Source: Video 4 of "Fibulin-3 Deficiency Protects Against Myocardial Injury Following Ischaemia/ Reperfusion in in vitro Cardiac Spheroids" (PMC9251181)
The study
The authors grow 3D cardiac spheroids in hanging drops from heart cells of wild-type or fibulin-3 knockout neonatal mice, change the oxygen level to mimic a heart attack with reperfusion (I/R), and compare the genotypes for contraction, cell death and gene expression.

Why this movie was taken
It is one of four contractility recordings (control or I/R, each genotype). By file number this is a wild-type spheroid after I/R (5% O2 for 24 h, 0% for 20 h, 5% for 17 h); no label in the frames confirms genotype or treatment. It is a screen recording of IonOptix video edge-detection software. The upper strip is the live greyscale transmitted-light view, with no fluorescent marker; the rounded object is the spheroid. Red and green lines are software overlays, with settings for the left and right edges; the red and green curve below is probably the intensity profile used to find those edges. The countdown runs from 708.4 to 682.0 s remaining, about 26 s. No scale bar.

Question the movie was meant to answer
What contractile activity, if any, does the spheroid show under this condition?

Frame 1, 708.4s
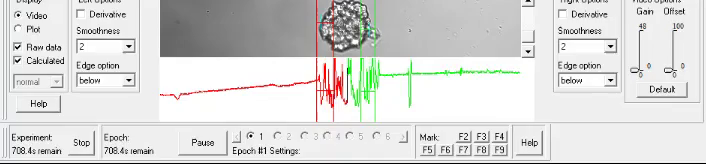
The spheroid is a small piece of rebuilt heart tissue: neonatal mouse cardiac cells, typically cardiomyocytes with fibroblasts and endothelial cells, that have aggregated in a hanging drop and are held together by cadherin junctions and matrix. In such tissue, spontaneously active myocytes fire action potentials that gap junctions pass to their neighbours. Calcium entry then triggers calcium release from the sarcoplasmic reticulum, the sarcomeres shorten, and if enough cells are coupled the margin is displaced and then recovers with each beat. It need not move inward all round: in the authors' beating recordings part of the margin bulges outward during the brief phase.

The recording tests whether that chain still works after simulated ischaemia and reperfusion. Oxygen loss is known to deplete ATP and overload cells with sodium and calcium, and reoxygenation adds oxidative stress, so beating may weaken, become irregular or stop. Fibulin-3, a secreted matrix glycoprotein, is presumably intact here if this is the wild type.

The spheroid is still a compact, roughly round aggregate, so its adhesion has largely survived. Its cells look rounded and refractile, giving a cobbled surface and a jagged intensity profile, and a small clump projects from one side. That clump could be loosely attached or shed cells, but without a control this cannot be called injury. One frame cannot show beating; that requires repeated movement of the edges.

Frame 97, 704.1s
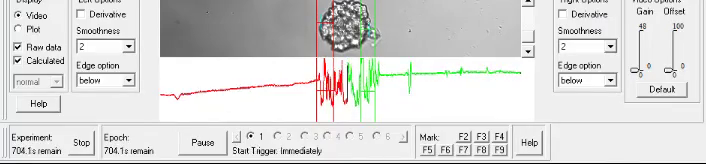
The spheroid shows no beat, but less of it has been seen than the clock suggests. The picture is held at 708.4 s and then skips to about 705.4 s, so only the last 1.3 s are live. In that time both margins and the projecting clump stay in place, moving neither inward nor outward.

The intensity profile across its interior switches between tall and low peaks several times, from one view to the next, without settling. The signal from a separate particle in the medium changes strongly as well. A particle cannot contract, so slight movement of the field, or of the image line being read, explains this better than sarcomere shortening.

The myocytes may be electrically silent, firing without enough calcium release or ATP to shorten visibly, or contracting in uncoupled patches too small to move the margin. All three are known outcomes of ischaemia and reperfusion. A brief or infrequent beat could have fallen in the missing 3 s, so this is not yet evidence of arrest.

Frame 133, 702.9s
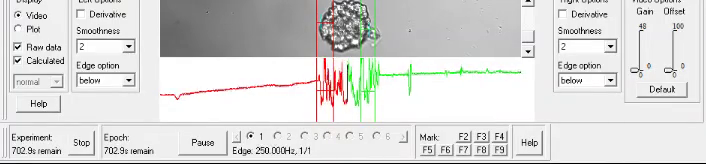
The spheroid stays mechanically quiet at its margin for another 1.2 seconds. Its left boundary, the projecting clump and the overall outline hold their places, with no displacement followed by recovery. The intensity peaks inside the tissue keep switching between tall and low, sometimes within a tenth of a second, but in no regular order and with no movement of the cells, so they give no sign of a twitch.

Spontaneously active neonatal mouse cardiac tissue often beats about once a second or faster, as the authors' wild-type control recording does, so a strong, regular, well-coupled rhythm would probably have shown itself by now. This makes slow or intermittent beating, contraction too weak to move the edge, or quiescence more likely than vigorous synchronous beating. The still outline cannot show whether pacemaking, calcium release or force generation is limiting, and a quiet spheroid need not be dead: stunned myocytes can survive reperfusion while contracting poorly.

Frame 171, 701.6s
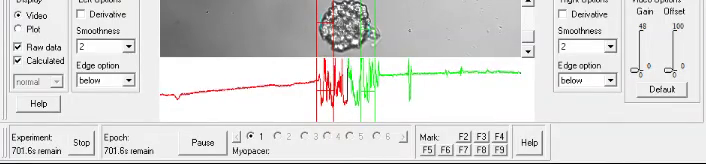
The spheroid remains mechanically quiet for another 1.3 seconds: its margins and the projecting clump keep their spacing, so there is no shortening across the tissue. At the start of this stretch the entire aggregate, clump included, shifts very slightly in one direction, by well under one percent of its diameter. A beat would move parts of the tissue relative to each other, whereas this is the whole piece moving together. The interior peaks still change height strongly and irregularly, with no cell following them.

The software's status line now reads "Myopacer", the name of a field stimulator, but with no value after it, and it comes after other settings shown in turn, so it is probably one item in a rotating list. Whether the myocytes are being paced is therefore unknown. If pacing were on, they would have to be failing to fire, failing to turn firing into calcium release and force, or shortening too weakly to move the margin. If it is off, loss of pacemaker firing alone could explain the stillness.

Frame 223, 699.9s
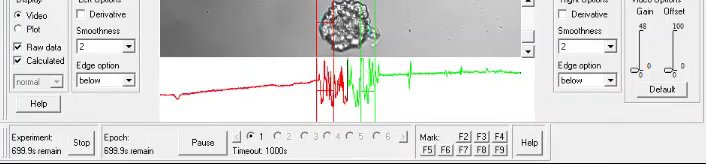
The spheroid shows no contraction over these 1.7 s; its width stays constant while the intensity pattern of its interior keeps switching. One tall peak is lost at 700.8 s, is back soon afterwards and is low again at 699.9 s, but between and before these moments it also rises and falls many times at uneven intervals. A coupled patch of myocytes twitching and relaxing should give an ordered fall and recovery, and neighbouring cells should be drawn toward it. Neither is seen.

At 699.9 s the whole aggregate jumps very slightly, with its margin, interior and clump all going the same way, and the separate particle in the medium moves with them. That is movement of the field, not force from the myocytes.

Tiny local contractions held in by passive or injured neighbours and matrix are still possible, but this pattern is not evidence for them. The status line now reads "Timeout: 1000s", which fits a rotating display and gives no sign of pacing.

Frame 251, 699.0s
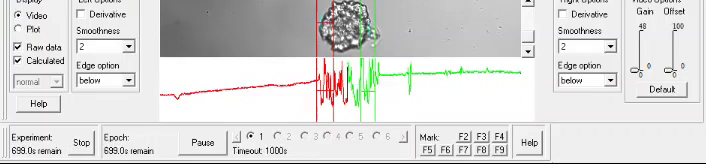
The spheroid still shows no contraction of the whole tissue: over 0.9 s its margins, bright surface cells and projecting clump keep their distances from each other while the interior intensity profile switches repeatedly. The tall peak missing at 699.9 s is present at 699.7 s, gone just after, strong again at 699.4 s, then low through 699.0 s.

If each switch were a beat, the myocytes would be cycling several times a second with uneven intervals. Neonatal mouse myocytes can beat fast, and ischaemia-reperfusion is known to promote irregular firing, but shortening should pull cells toward one another. What is seen instead is the whole aggregate, clump included, shifting very slightly and together, just after 699.9 s and again near 699.3 s. The separate particle's signal also changes with the interior.

Slight field movement, or sampling of different image lines, therefore explains the switching better than sarcomere shortening. Tiny local twitches remain possible, and a still margin does not tell us whether the myocytes are electrically silent, stunned or dead.

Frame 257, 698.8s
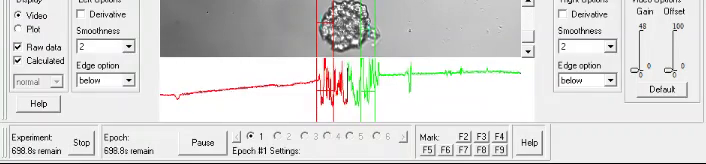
The spheroid did not visibly contract over this 0.2 s: the spacing of its margins, bright surface cells and projecting clump is unchanged. The whole aggregate makes one more very small shift together, back toward where it lay before, as the field settles. The interior peak rises partway and falls again, so the switching has not stopped.

So short a stretch does not tell us why the tissue is still. A single twitch in neonatal mouse myocytes typically lasts a few tenths of a second, so a beating tissue could simply be at rest between beats for this long. Silent, weakly contracting or stunned myocytes all remain possible.

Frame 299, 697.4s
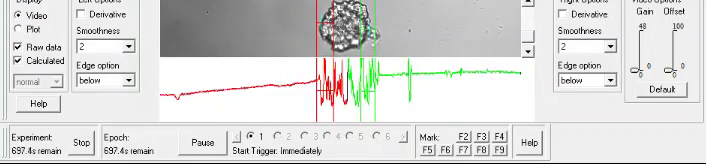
The spheroid still makes no visible beat of the whole tissue over these 1.4 s: its margins, bright surface cells and projecting clump hold their places, and the profile dips marking its left edge do not shift. The interior peak goes on switching. It is low at 698.8 s, tall around 698.4 s, low again near 698.1 s, tall by 697.9 s, and drops once more for an instant near 697.7 s.

These states last anything from under a tenth to about two tenths of a second or more, with no fixed rise and recovery, and no cell moves with them, so they do not look like twitches. The separate particle's signal is also deeper at the end than at the start, which shows that something in the field other than the tissue is moving.

A twitch large enough to move the margin at about once a second would probably have appeared in this interval. Quiescence, slow or infrequent beating, or contraction too weak or uncoupled to reach the margin all remain possible.

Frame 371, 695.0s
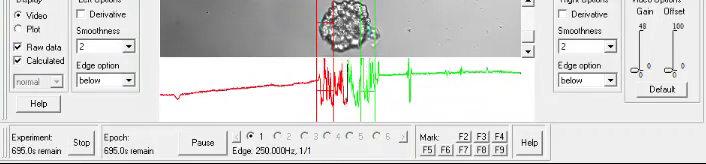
The spheroid still produces no visible beat of the whole tissue over these 2.4 s. Its margins keep the same separation, and its bright surface cells and projecting clump stay where they are relative to them. Early on, the whole aggregate shifts together by less than one percent of its diameter and returns within about 0.2 s. That is brief enough for a twitch, but every part goes the same way at once, as in field movement, with no pull toward a contracting patch.

The interior peak keeps switching throughout, in no order: it is mostly tall from 696.6 to 696.1 s, then alternates, and is tall again just before 695.0 s. The separate particle's signal hardly changes here, so field movement does not account for every switch, and altered line sampling probably contributes.

With about 10 s of live recording now seen without a visible beat, sustained rhythmic beating strong enough to move the margin is unlikely. Rare beats, weak uncoupled contraction, post-ischaemic stunning and electrical silence all remain possible. The status line reports edge sampling at 250 Hz, so the underlying recording may hold brief, small movements these frames miss.

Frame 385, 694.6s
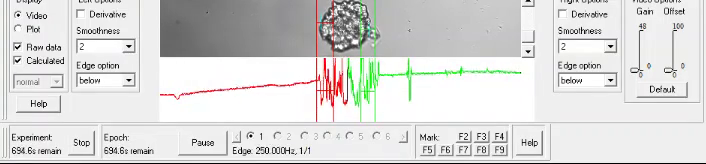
The spheroid did not visibly contract over this 0.4 s: its margins, bright surface cells and projecting clump hold their places, and the profile dips at its left edge do not move. The interior peak rises, drops and rises again within about 0.2 s, then stays fairly tall. A twitch of neonatal mouse myocytes would typically shorten and relax within a few tenths of a second, but these changes come without cell displacement, so they are poor evidence for a beat.

The separate particle's signal changes little this time, so whole-field movement is less clearly the cause than before. A tiny local shift of cells or altered line sampling could still produce it.

The right-hand edge window lies where the clump joins the spheroid. If those cells are loosely attached, movement there might not faithfully report force from the main myocyte network. Rest between beats, weak contraction and electrical silence remain indistinguishable.

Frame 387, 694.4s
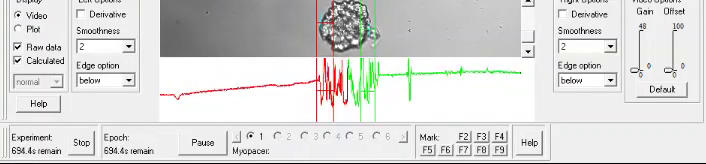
The spheroid did not visibly contract over this 0.2 s. Its margin, surface cells and projecting clump hold their places, the profile dip at its left edge stays at the same position, and the tall interior peak is only somewhat lower. So short a stretch cannot tell a quiet tissue from one at rest between beats.

The status line has returned to "Myopacer:" with nothing legible after it, supporting the view that this is one item in a rotating display. It gives no evidence that the myocytes are being paced, so absent pacemaker firing remains as possible as failed calcium release or weak force generation after reperfusion.

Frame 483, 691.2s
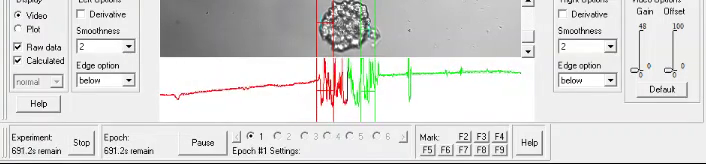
The spheroid makes no visible beat of the whole tissue over these 3.2 s. Its margins, surface cells and projecting clump keep their spacing in every view, about fifteen a second, so a typical twitch of a few tenths of a second could not have slipped between them. The tall interior peak does not persist: it falls and returns many times at uneven intervals, staying low in most views of the second half. The whole aggregate also makes a few very small shifts together, between about 692.5 and 691.8 s, without changing width.

In the authors' wild-type control recording, beats come about once a second and change the spheroid's width by roughly half a percent or more. Here three such beats would have been expected, and none is seen.

The margin also shows no slow inward creep, so no contracture is developing here. Reperfused myocytes are known to hypercontract when ATP is remade while calcium is still high (PMC12325465). If that happened earlier, they could now be still because they are already locked short, an alternative to electrical silence or stunning that a constant outline cannot exclude.

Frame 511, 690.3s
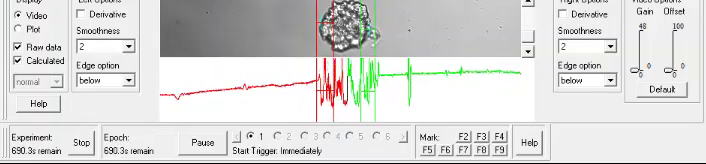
The spheroid shows no visible beat of the whole tissue over these 0.9 s: margin, surface cells, clump and left-edge dip all stay put. The interior peak near the inner limit of the left edge window falls at 691.0 s and stays low for about 0.4 s, rises for an instant at 690.6 s, drops again, and is tall by 690.3 s. A fall and recovery of that length could fit a slow, weak twitch in a small coupled patch of myocytes, and the separate particle's signal changes little, so whole-field movement is not clearly the cause.

Even so, the recovery is broken rather than smooth, and the peak moves between the same two states seen earlier at irregular intervals, with no cell being drawn along. Altered line sampling is at least as likely. If this is contraction, its force is not reaching the margin, as expected of poorly coupled or stunned myocytes, but a single event shows no rhythm.

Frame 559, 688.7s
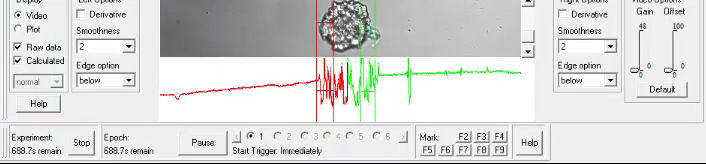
The spheroid makes no visible beat of the whole tissue over these 1.6 s. Its margins, bright surface cells and clump hold their places, and the left-edge dip does not move. The interior peak is low in many views, but it climbs through intermediate heights to tall near 689.4 s, falls at once, and is tall again for an instant shortly before 688.7 s.

The low spells are therefore interrupted and of unequal length, while a beating patch of neonatal mouse myocytes would shorten and relax over a fairly constant few tenths of a second. The peak looks more like the readout of one shifting image line than rest and contraction. Views come about fifteen a second, so a twitch of ordinary length that moved the margin would have been caught.

The myocytes may be silent, stunned or too poorly coupled to move the margin, and the frames cannot tell which.

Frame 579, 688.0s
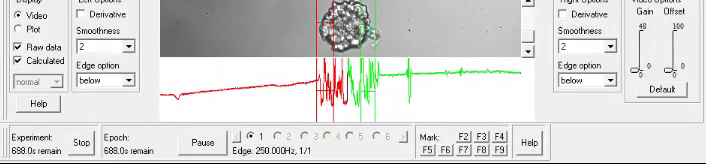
The spheroid still makes no visible beat of the whole tissue over these 0.7 s. The distance between its margins does not change, and its surface cells and projecting clump keep their places within it. The interior peak is tall for most of this stretch but falls twice, at about 688.3 s and again just before 688.1 s.

Each fall is short enough for a myocyte twitch. At the second, however, the whole aggregate shifts very slightly to one side with its clump, every part in the same direction, as when the field moves. Contracting cells would instead close the distance between neighbours. I do not count either fall as a beat.

A strong twitch of typical duration would have been hard to miss at this sampling. Any contraction must have been too weak or too local to move the margin, and rest between infrequent beats, electrical silence, stunning and poor coupling all remain open.

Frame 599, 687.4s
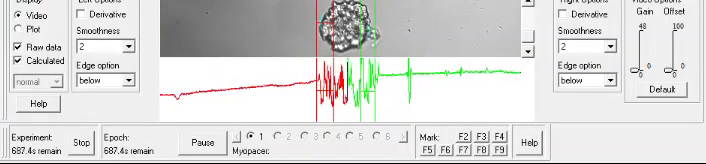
The spheroid makes no beat over these 0.6 s, but it wobbles. The whole aggregate, clump included, shifts very slightly back and forth about four times, at uneven intervals, by no more than about half a percent of its diameter. Its two margins keep the same separation, and the cells do not draw together.

The interior peak is lower near 687.9 s, tall by 687.7 s, gone for an instant near 687.6 s and low again at 687.4 s, when neighbouring peaks are lower too. The last two falls come with shifts of the whole aggregate. With the falls before 688.0 s, the spacing is roughly 0.1 to 0.3 s and irregular, which would be very fast for neonatal mouse myocytes.

Fast, weak local twitching is therefore a poorer explanation than slight movement of the dish or field. Any force the myocytes generate is still not reaching the margin.

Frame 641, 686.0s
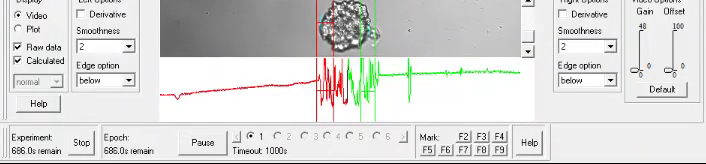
The spheroid makes no beat of the whole tissue over these 1.4 s, although its slight wobble continues. The aggregate shifts back and forth together some seven times, 0.1 to 0.5 s apart, with margin, interior and clump moving the same way. Its width stays constant to within about a quarter of a percent, less than the change at each beat of the authors' wild-type control. The interior peak also keeps switching, falling completely near 687.1, 686.8 and 686.5 s and returning each time.

The repeated shifts deserve attention, because spheroids that beat also rock. In tissue that contracts, though, rocking comes with a change in width, as in the authors' beating recordings, and here it does not. The spacing is also uneven. Vibration of the dish or field, or image compression, is the better reading.

Any pacemaker firing that persists in the myocytes is not becoming coordinated shortening of the tissue; silence, stunning and poor coupling still cannot be separated.

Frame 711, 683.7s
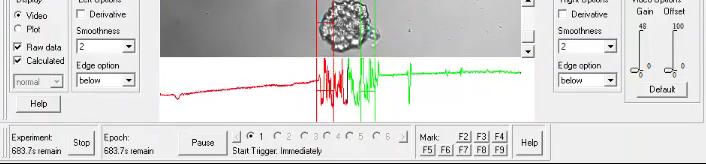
The spheroid still makes no visible beat of the whole tissue over these 2.3 s. Its margins, surface cells and projecting clump hold their spacing, while small shifts of the whole aggregate recur a few times, less often toward the end. The interior peak switches many times, in no order and without moving sideways, so it again gives little sign of cells shortening.

The view is refreshed about fifteen times a second, so an isolated twitch strong enough to move the margin should have been seen. Across nearly 22 s of live recording, the unchanged outline argues against both sustained strong beating and progressive contracture. If this is the I/R wild type, intact fibulin-3 has not ensured visible contraction. The authors' wild-type control recording does beat, which makes reperfusion injury the likely reason for the stillness, but one spheroid of each kind cannot prove it. Stillness is also not evidence of cell death: silent, stunned or poorly coupled myocytes could look the same.

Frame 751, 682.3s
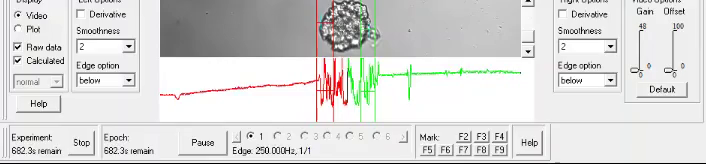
The spheroid ends this stretch as it began, with no visible beat of the whole tissue over the last 1.4 s. Its margins, surface cells and projecting clump hold their spacing. The whole aggregate makes one brief shift together near 682.9 s and returns by 682.8 s, without changing width. The interior peak varies all through, with its deepest falls near 682.8 to 682.7 s and again near 682.4 s. The first comes as the aggregate settles back, so it is no better evidence of shortening than the earlier switches.

Over about 23 s of live recording, the frames therefore show an intact aggregate without coordinated contraction, although very weak or local twitches could be missed. What has failed remains unknown: pacemaker firing, calcium release, force generation or coupling between myocytes. Calcium imaging, confirmed pacing and a viability stain could separate these.

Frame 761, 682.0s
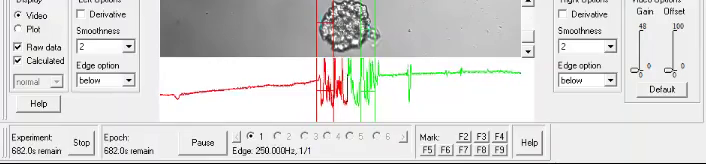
The spheroid makes no visible beat of the whole tissue over these last 0.3 s: its margins, surface cells and projecting clump hold their places, and the left-edge dip stays put. Inside the tissue, the peak near the inner limit of the left edge window falls by 682.2 s, is lowest at 682.1 s and is tall again by 682.0 s.

That duration suits a neonatal mouse myocyte twitch, but the previous fall was only about 0.3 s earlier and the ones before it came at other spacings, so there is no rhythm. The peak again changes height without moving sideways. The separate particle's signal is also shallower during the fall and deep again on recovery, which favours a field or sampling change over contraction.

Weak, poorly coupled local twitching thus remains possible but unproven. Any force the myocytes generate still does not visibly move the margin, and the 250 Hz edge record would be a better test than these frames.

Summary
The spheroid is a small aggregate of neonatal mouse heart cells. In such tissue, myocytes normally fire spontaneously, pass action potentials through gap junctions, release calcium and shorten their sarcomeres, so a well-coupled aggregate displaces its margin and recovers with each beat. Ischaemia and reperfusion are known to disrupt each step.

The picture is held at 708.4 s and skips to about 705.4 s, so some 23 s are live. From then to 682.0 s the tissue stayed compact, and its margins, bright surface cells and projecting clump kept their spacing. No whole-tissue beat or slow contracture was visible. Two things did change. The interior intensity profile switched between tall and low about six times a second, irregularly, with no lasting state and no cell moving with it. The whole aggregate also made small shifts, clump included, by about half a percent of its diameter or less, most often between 688.2 and 684 s. Every part moved the same way, and a particle outside the tissue mostly moved with it, so movement of the dish or field, or image compression, is more likely than contraction.

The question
The movie largely answers this: the spheroid shows no coordinated contraction. Its width stays constant to within about a quarter of a percent from 705.4 to 682.0 s, viewed about fifteen times a second, and a repeated beat of only 0.2 percent across it would have stood out.

The authors' other recordings show what a beat looks like in the same setup. Their wild-type control beats about once a second and the fibulin-3 knockout after I/R about once every 6.5 s, each changing width by roughly half a percent or more. At either rate several beats should have appeared here. The authors' supplement describes this recording as cessation of contraction in a wild-type spheroid after I/R, and the frames agree.

Very weak, local or rarer contraction is not excluded, and up-and-down movement is measured less finely than width because one edge is cut off. The frames cannot separate electrical silence, stunning and poor coupling. One spheroid per condition cannot prove that I/R or fibulin-3 is the cause.

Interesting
First, the tissue wobbles without contracting. The beating spheroids also rock, but with a change in width. Here the shifts are uniform and uneven in time, so I am fairly confident they are not beats. A fixed bead beside the spheroid, the raw 250 Hz edge trace and a repeat after blocking myosin with blebbistatin would test this. Calcium imaging would show whether silent-looking cells still fire.

Second, the spheroid keeps its shape and size. Adhesion has evidently survived, and I am fairly confident that no contracture develops during these 23 s. Stunned myocytes are alive and can recover (PMC12751039), whereas hypercontracted ones are locked short (PMC12325465), and both could look still. Viability staining, sarcomere-length imaging and confirmed field pacing would separate stunned, hypercontracted and dead myocytes.

Third, a small clump projects from the margin beside the right-hand edge window. It could be shed cells or incomplete compaction; its presence is clear, its cause is not. If loosely attached, it might report force poorly. Time-lapse from before ischaemia, cadherin, troponin and death-marker staining, and edge tracking away from the clump would help.

